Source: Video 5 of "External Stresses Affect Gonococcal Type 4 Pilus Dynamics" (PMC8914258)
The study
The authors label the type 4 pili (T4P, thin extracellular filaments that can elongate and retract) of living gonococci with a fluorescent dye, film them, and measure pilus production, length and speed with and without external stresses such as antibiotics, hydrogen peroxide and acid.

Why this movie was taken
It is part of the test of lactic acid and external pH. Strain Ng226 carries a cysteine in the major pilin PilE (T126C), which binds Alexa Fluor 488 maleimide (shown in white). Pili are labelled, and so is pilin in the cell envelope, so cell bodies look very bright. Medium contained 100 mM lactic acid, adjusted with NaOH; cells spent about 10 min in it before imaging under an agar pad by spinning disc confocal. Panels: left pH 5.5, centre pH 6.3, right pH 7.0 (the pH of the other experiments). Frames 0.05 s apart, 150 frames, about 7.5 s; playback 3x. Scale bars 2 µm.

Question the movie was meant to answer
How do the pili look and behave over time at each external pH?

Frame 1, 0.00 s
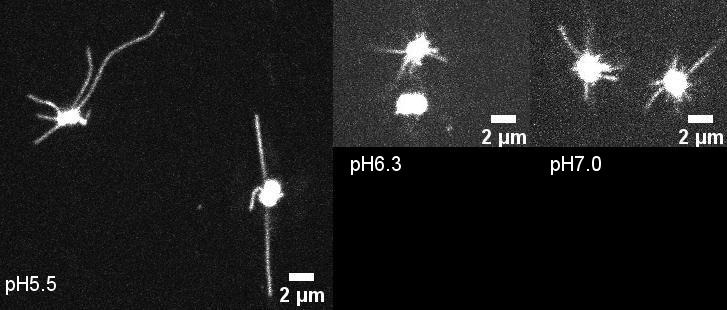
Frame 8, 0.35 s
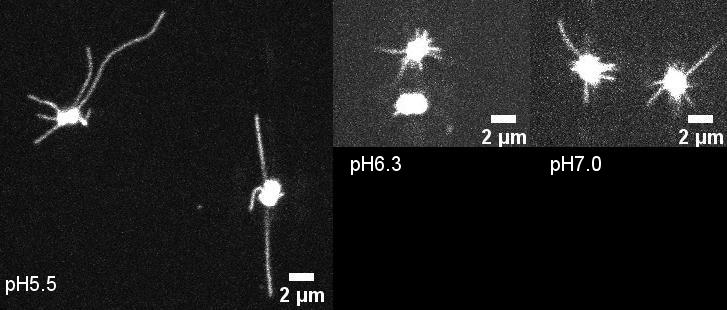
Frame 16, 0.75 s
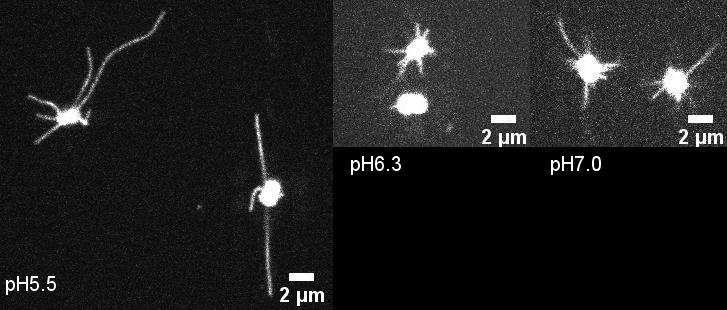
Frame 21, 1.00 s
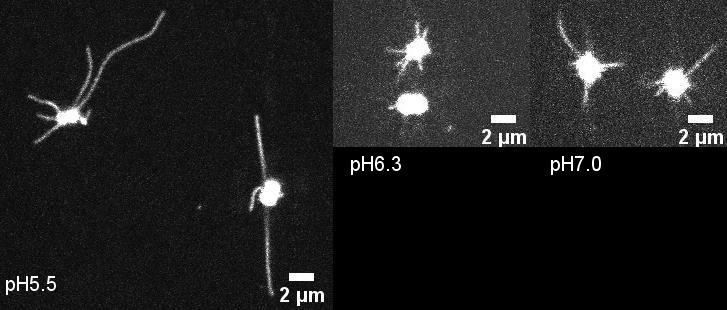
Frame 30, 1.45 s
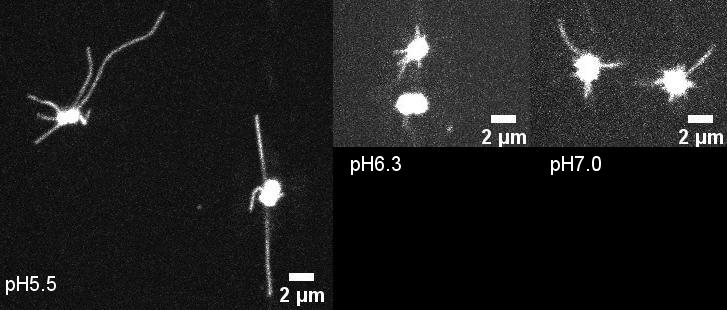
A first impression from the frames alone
At pH 5.5 long pili are frozen, neither changing length nor fluctuating sideways. Seen: filaments of about 5–10 µm keep tips and bends for 7.5 s, while at pH 7.0 individual pili complete cycles of growth and retraction in about 2–5 s. The lack of lateral wobble is a second, separate anomaly. A stalled motor would stop length change but would leave a free semiflexible filament bending thermally. Inference: motor arrest alone does not explain the picture. The filaments are probably also stiffened (bundled), stuck along their length to glass or agar, or under tension. Cell injury with energy loss could add motor arrest.

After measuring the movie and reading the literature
Acid-stilled pili: reported, probably pinned by the pad
At pH 5.5, nine of nine measured pili on two cells kept their length for 7.5 s and hardly moved sideways, but the paper already reports the lost retraction, and several pili without acid lie nearly as still, so the lack of wobble need not be due to acid.

The decisive controls for the cause, a delta-pilT movie at either pH, flow, a viability dye and a return to pH 7.0, are not available here, so what follows separates what is seen from why.

Gonococcal pili normally shoot out and retract within seconds. In the pH 5.5 panel, nine of nine measured filaments on two cells do neither: tip slopes stay within 0.003 µm/s of zero by a fit that fading cannot bias. Three of three pH 7.0 pili in the same file move at around 1 µm/s or lose about 2 µm in 3 s. The image is not frozen; noise changes in every frame.

The missing sideways wobble is also real within limits. On open stretches of the four longest filaments the midline varies by 6-10 nm, close to noise, and injected shifts of 10-40 nm are recovered. It is not perfect: most blocks exceed the static simulation by 1-5 nm, slow motion adds about 4 nm, and one of six filaments steps 45 nm beside its cell.

Is this stillness special to acid? The evidence leans to no. Two of two long pH 7.0 pili retract along fixed curves near their own, larger, noise, and one pilus on a ceftriaxone-treated cell rests at noise for 4.5 s. In Fig. S6, delta-pilT pili keep their curves for 4.5 s by eye. Other measurements are less kind: parts of a retracting pilus in Movie 1 shift by 43-62 nm, a Movie 2 control pilus sits slightly above noise, and the ceftriaxone pilus moved 55-95 nm before settling. Pili under the pad can therefore move sideways, and the comparison rests on few pili with poorer noise.

I favour motor arrest plus ordinary confinement between glass and agar, at about 75% for the lateral part. An extra acid-dependent adhesion, or bundles too thin to resolve, is not excluded; filaments are no wider than at pH 7.0, and persisting bends argue against tension. The reader rightly said arrest alone is insufficient and named sticking as an option; a second anomaly specific to pH 5.5 is not supported.

The paper reports the lost retraction and long pili. It gives no pH 5.5 value for speeds, production, lifetime or pilus number (Figs 6D-F, S10), and no lateral measurement in what I read. The leftover is that none of nine filaments grows, although the paper calls the elongation motor functional. Growth may simply have ended before filming; two cells and 7.5 s cannot decide.

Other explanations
Acid-dependent sticking along the length (about 20% as an extra). For: same picture; pH 5.5 noise is lowest and so is the motion; some non-acid pili do shift. Against: not required by the still non-acid pili. Untested.
Bundling/stiffening (about 10% as a contributor). For: brightness varies within the panel, about 85 to 165 grey levels on open stretches; a rough gain estimate (slope 8.9 vs 22) allows brighter filaments at pH 5.5. Against: label, focus, exposure and scaling explain that too; width 0.26-0.27 µm on open stretches against 0.29-0.31 µm in mid-filament at pH 7.0 shows no widening; no fraying seen here or in Fig. 6A. Thin bundles are below the optical limit.
Tension (under 5%): bends and hooks persist on free-tipped filaments.
Injury or energy loss as cause of motor arrest (about 35%, may combine with PilT inhibition). For: none of nine filaments grows; lactic acid lowers gonococcal viability more than HCl at pH 4.4-5.3 (PMC5723648). Against: CCCP gives slower and shorter pili, not longer (Fig. S9), so loss of energy would have to follow growth.
Frozen or repeated frames (under 2%): excluded by a check.

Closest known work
Nearest: PMC8914258 (source; opened). Same: no retraction and long pili at pH 5.5, on far more pili (more than 247 for length). Different: it does not measure lateral motion and gives no pH 5.5 elongation speed. What is left as new is only a bound on lateral motion for a few filaments, and 0 of 9 growing in this clip.
PMC3691265 (opened): gonococcal proton motive force against external pH; uncoupling slows the motor; speed switching found between pH 6.0 and 7.8; no pH 5.5 pilus imaging in the passages read.
PMC5723648 (opened): lactic acid reduces gonococcal viability at pH 4.4-5.3 more than HCl; no pili in the passages read.
PMC5142622, PMC4449605 (abstract openings only): PilT activity and Neisseria motility; no acid or wobble claim seen.

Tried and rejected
Frozen frames: rejected. Fading as the cause of apparent shortening: tested by free-amplitude fit; the common negative trend disappears. Insensitive method: rejected by valid injections; first run discarded. Third pH 7.0 pilus: first track failed, repeated successfully. Cell-body registration failed in software; body centroids are disturbed by pili at the edges (shifts up to 63 nm at pH 5.5, 212 nm at pH 7.0), so only the fixed speck serves as drift reference (SD 11-13 nm, end shift 8 nm or less). Movie 2 blocks next to the cell (SD 76-187 nm) are probably other pili or cell edge and were not used as stillness evidence. Bundling by brightness: inconclusive. Searches for acid-induced bundling, static pili or wobble gave no match in titles and abstract openings; that does not prove absence.

